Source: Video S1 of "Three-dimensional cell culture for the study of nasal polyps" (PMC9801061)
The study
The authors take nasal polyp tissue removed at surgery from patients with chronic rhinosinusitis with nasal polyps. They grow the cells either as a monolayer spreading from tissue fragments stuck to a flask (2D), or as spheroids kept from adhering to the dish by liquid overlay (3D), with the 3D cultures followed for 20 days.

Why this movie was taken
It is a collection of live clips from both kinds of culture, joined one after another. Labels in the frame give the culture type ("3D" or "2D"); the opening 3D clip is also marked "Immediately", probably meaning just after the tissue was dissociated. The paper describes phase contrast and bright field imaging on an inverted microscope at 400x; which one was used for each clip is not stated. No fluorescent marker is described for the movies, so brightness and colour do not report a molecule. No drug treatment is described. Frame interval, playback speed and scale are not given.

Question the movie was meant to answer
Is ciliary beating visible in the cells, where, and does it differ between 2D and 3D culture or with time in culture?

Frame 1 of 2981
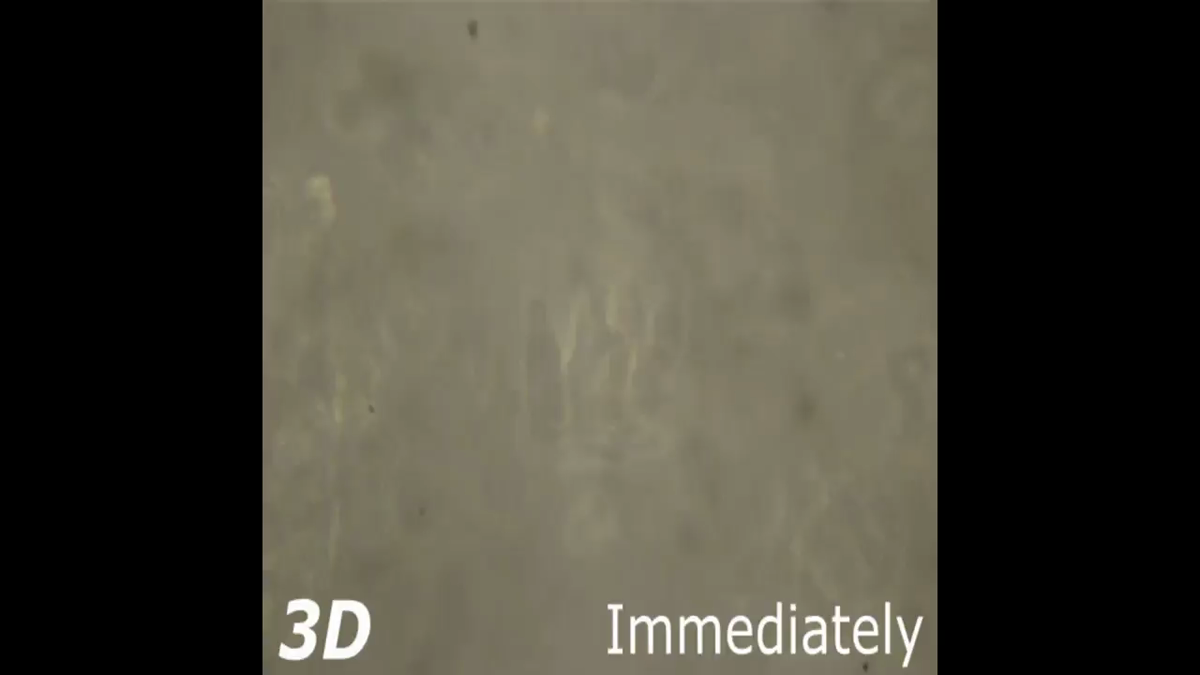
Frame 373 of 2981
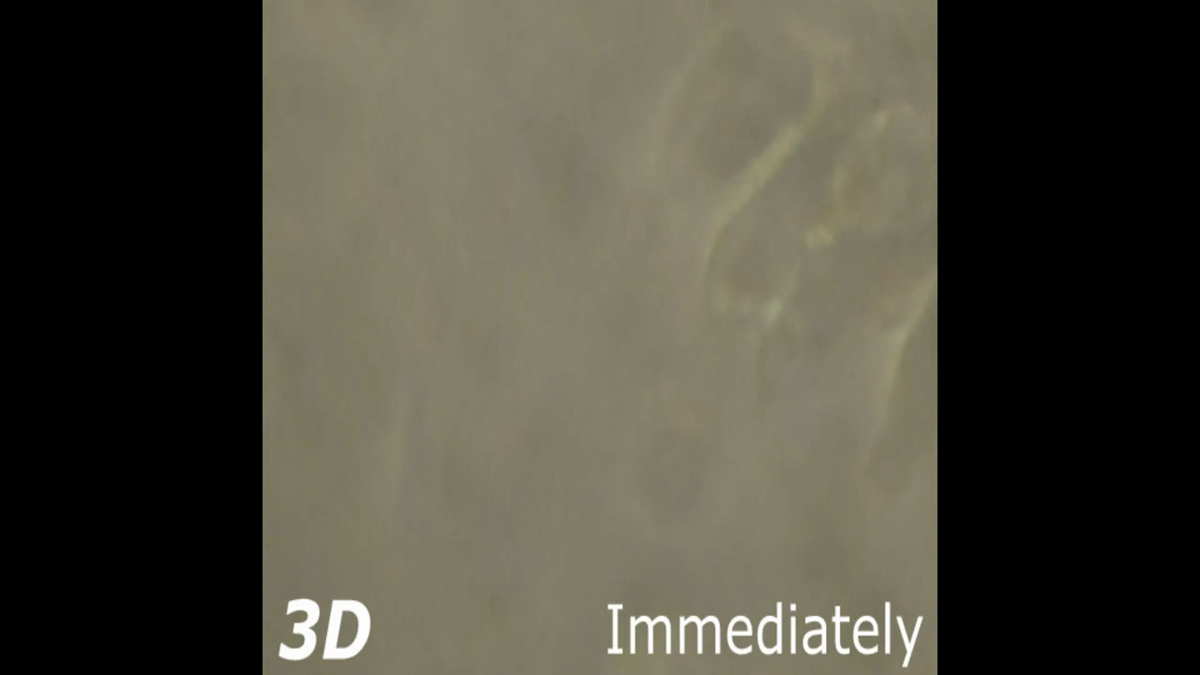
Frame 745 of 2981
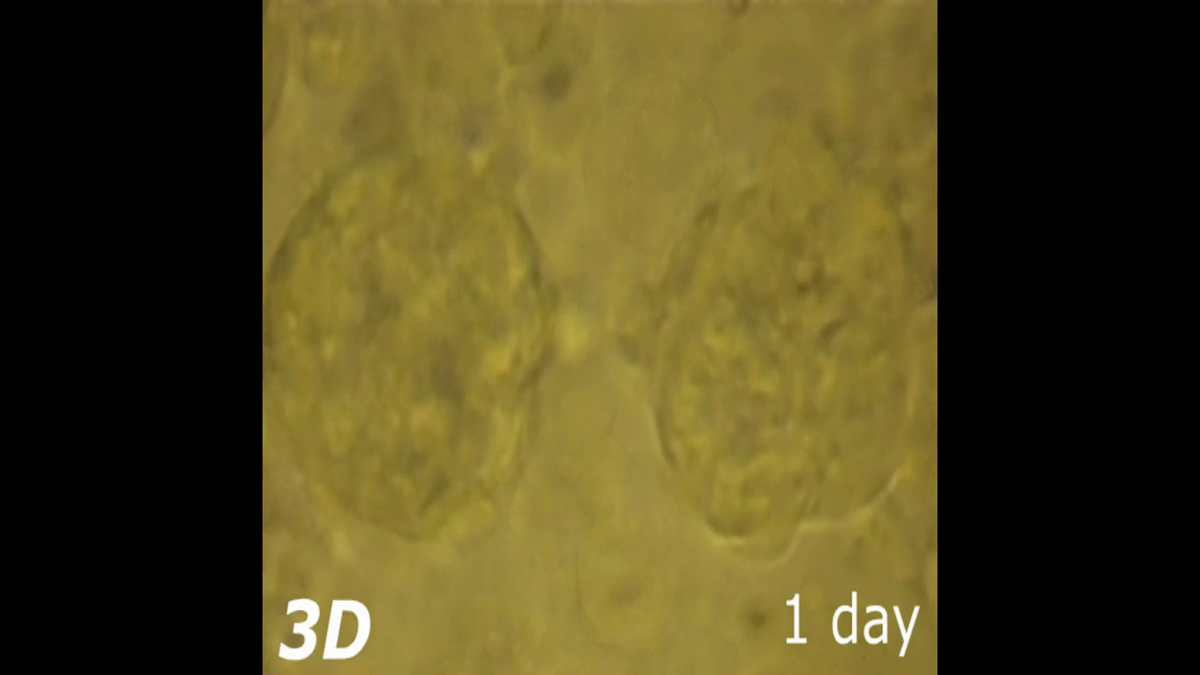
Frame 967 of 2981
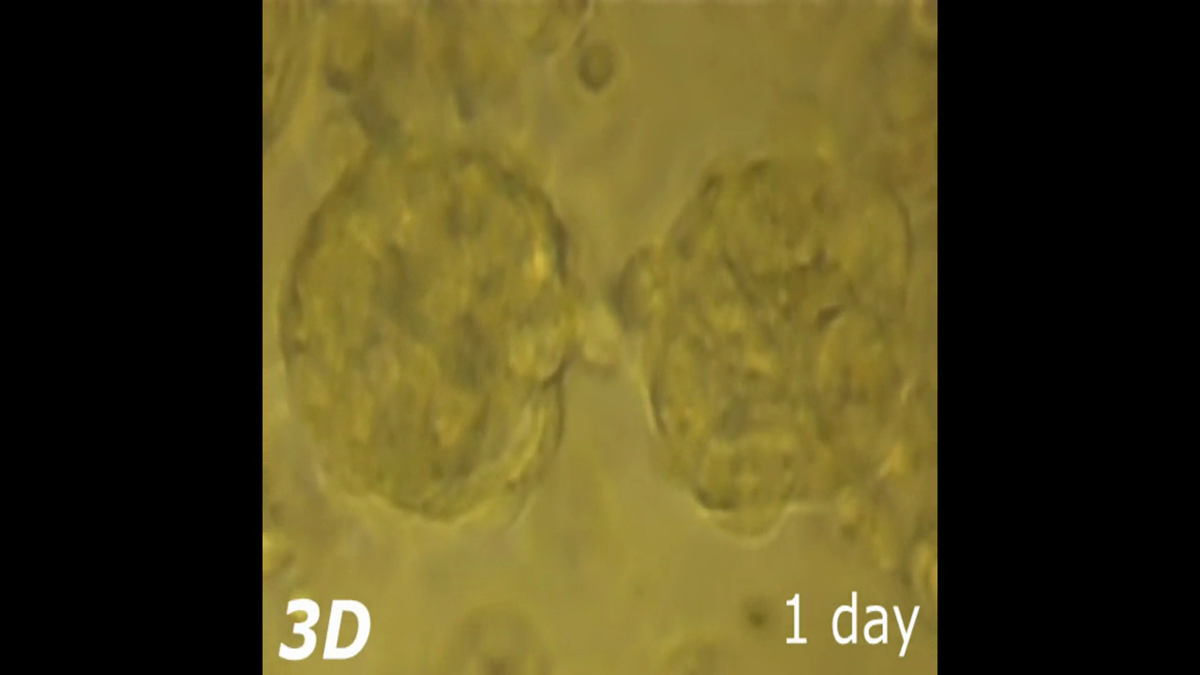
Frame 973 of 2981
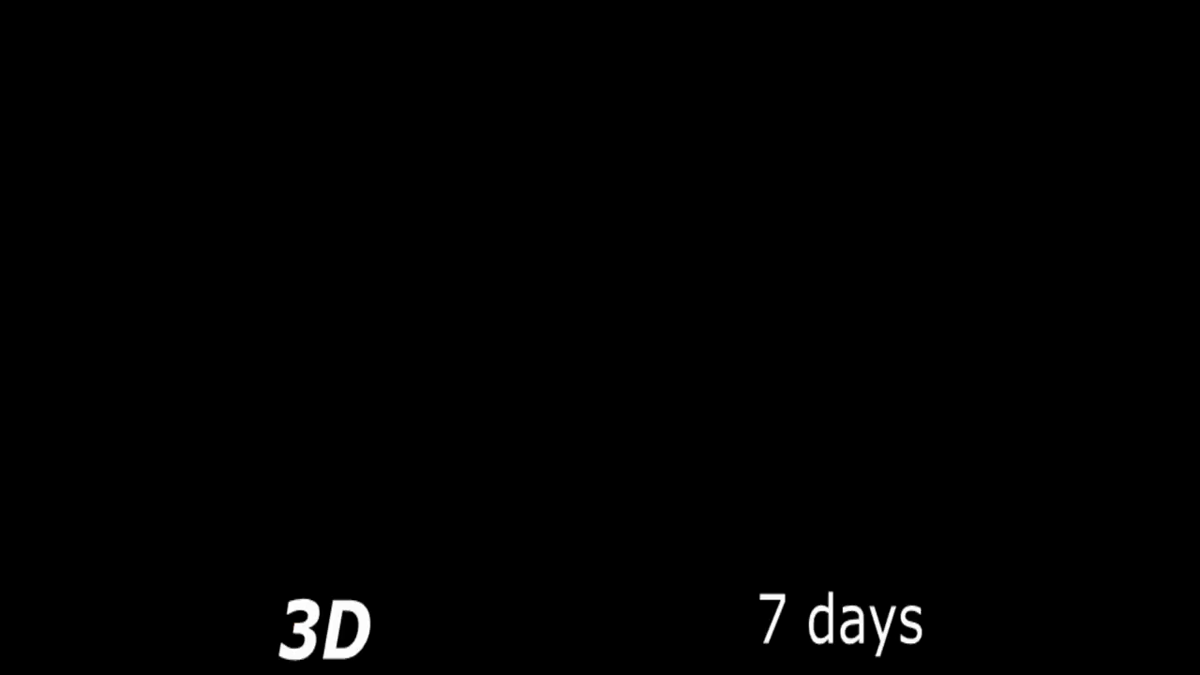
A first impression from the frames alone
The spinning cell group also travels round a loop, once per turn, like a circular swimmer. Seen: while turning clockwise, the group moves from mid-field toward the head of the view, then across, down and partly back (frames 171, 256, 341, 426, 511). This is a curved clockwise path, and the loop takes roughly as long as one body turn. A ring-like body near the path stays put. Known: a rigid swimmer with an off-centre thrust fixed to its body turns and circles with the same period. Inference: an uneven patch of outward-facing cilia could supply both push and torque, so the path may show where the active cilia sit. The notes record turning and travel but not this coupling. A tether around a pivot or a vortex at the group's depth could look the same.

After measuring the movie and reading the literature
Ciliated cell clump swings around its own edge
In one event, a freshly dissociated nasal polyp cell clump travels round most of a loop because it turns, almost rigidly, about a nearly fixed point at its own edge, and the movie cannot tell an anchored clump from a freely circling swimmer.

When nasal polyp tissue is pulled apart, groups of ciliated cells come free and may be moved by their cilia. The first reader saw one such group turn clockwise while travelling round a loop, and suggested an off-centre ciliary push. This is one group and about one turn.

What the movie cannot test comes first. There is no inhibited or fixed group, no particle known to be at the same depth, and no frame interval, and the cilia were not located. So the cause is untested.

The motion itself is real. The background hardly shifts while the group moves. The magnified clip is a digital zoom that restarts the opening shot and then runs on, so the opening frames are not a second turn.

The loop and the turn are one motion. A single fixed pivot explains the movement better than spinning about the visible centre in 30 of 33 usable frame pairs of 38 (mean correlation 0.73 against 0.31). From frame 266 the pivot lies near pixel (729,316), with block medians within about 30 pixels but wider scatter between pairs. Turning every frame back about that point gives a sharp picture of the group with the pivot on its edge and almost nothing on the far side. The measured turn is about 310 degrees. Before frame 266, with a cross-fade and a focus change, the pivot is poorly fixed and may have moved.

What holds the pivot is open. A group anchored at its edge and a free swimmer with steady thrust and torque move identically, so the proposed velocity-angle test cannot decide. The pivot falling on the edge slightly favours a held edge (about 45%) over free circling (about 35%). A bright spot there looked like an anchor, but its texture turns with the group, so it is simply the part that moves least. Still background objects speak weakly against general flow, because they may lie in another plane.

The paper reports ciliary beating from dissociation to day 20 and does not mention movement of groups. None of its three figures shows this group. The 7-day spheroid in the same movie tumbles in place. The nearest known result is spinning of healthy nasal spheroids (PMC5364668). Looping airway constructs, and the dependence of path curvature on active cilia, are also published (PMC10811512; PMC12467051). What remains new is one edge-pivoting group, an ordinary variant of known behaviour.

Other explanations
1. Free circular swimmer with body-fixed thrust and torque (first reader's idea), about 35%. For: it too gives a fixed centre, and circling airway constructs are known. Against: the centre falling on the body edge would be a coincidence. Kinematics cannot exclude it.
2. Vortex or flow at the group's depth, about 14%. Against: the ring and background blobs stay still, but they may be stuck or in another plane. A search for moving particles left of the group found none, but had no positive control and so counts for little.
3. A larger body spinning about its own centre with one sector in focus, about 5%. Against: almost no change on the far side of the pivot.
4. Stage motion or editing artefact, about 1%.

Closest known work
Nearest: PMC5364668 (opened, passages read). Healthy nasal brushing spheroids are often spun about their own axis by cilia, usually large and surrounded by mucus. Same: human nasal tissue, rotation. Differs: own-axis spin of formed spheroids; here the pivot is at the edge of a freshly dissociated group.
PMC10811512 (opened, passages read): Anthrobots move in tight loops to lines, circling the most persistent class, movement type linked to morphology. Differs: cultured, free-moving constructs.
PMC12467051 (opened, passages read): CiliaBots with loop-de-loop paths; translational and rotational speed and curvature measured; curvature depends on active cilia coverage. This covers the inferred thrust-and-path link.
PMC12854670 (abstract only): sessile versus motile ciliates.
Left as new: only the edge pivot, in one group.

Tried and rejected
Dense optical flow with RANSAC had only 1-12% inliers. A first FFT registration stopped at the time limit. A first replay match was spoiled by frame borders (redone), and one run returned nothing. The assumed 4:3 correction was tested later: 1.333 gave the highest NCC (0.67; 0.51 at 1.0, 0.62 at 1.5), rate unchanged at about 0.9 degrees/frame, though single pairs ranged 0.20-1.55. The edge spot as evidence for an anchor was rejected, since it turns with the group. A constant angle between velocity and body axis was not tested separately; it follows from a fixed pivot in both main rivals.

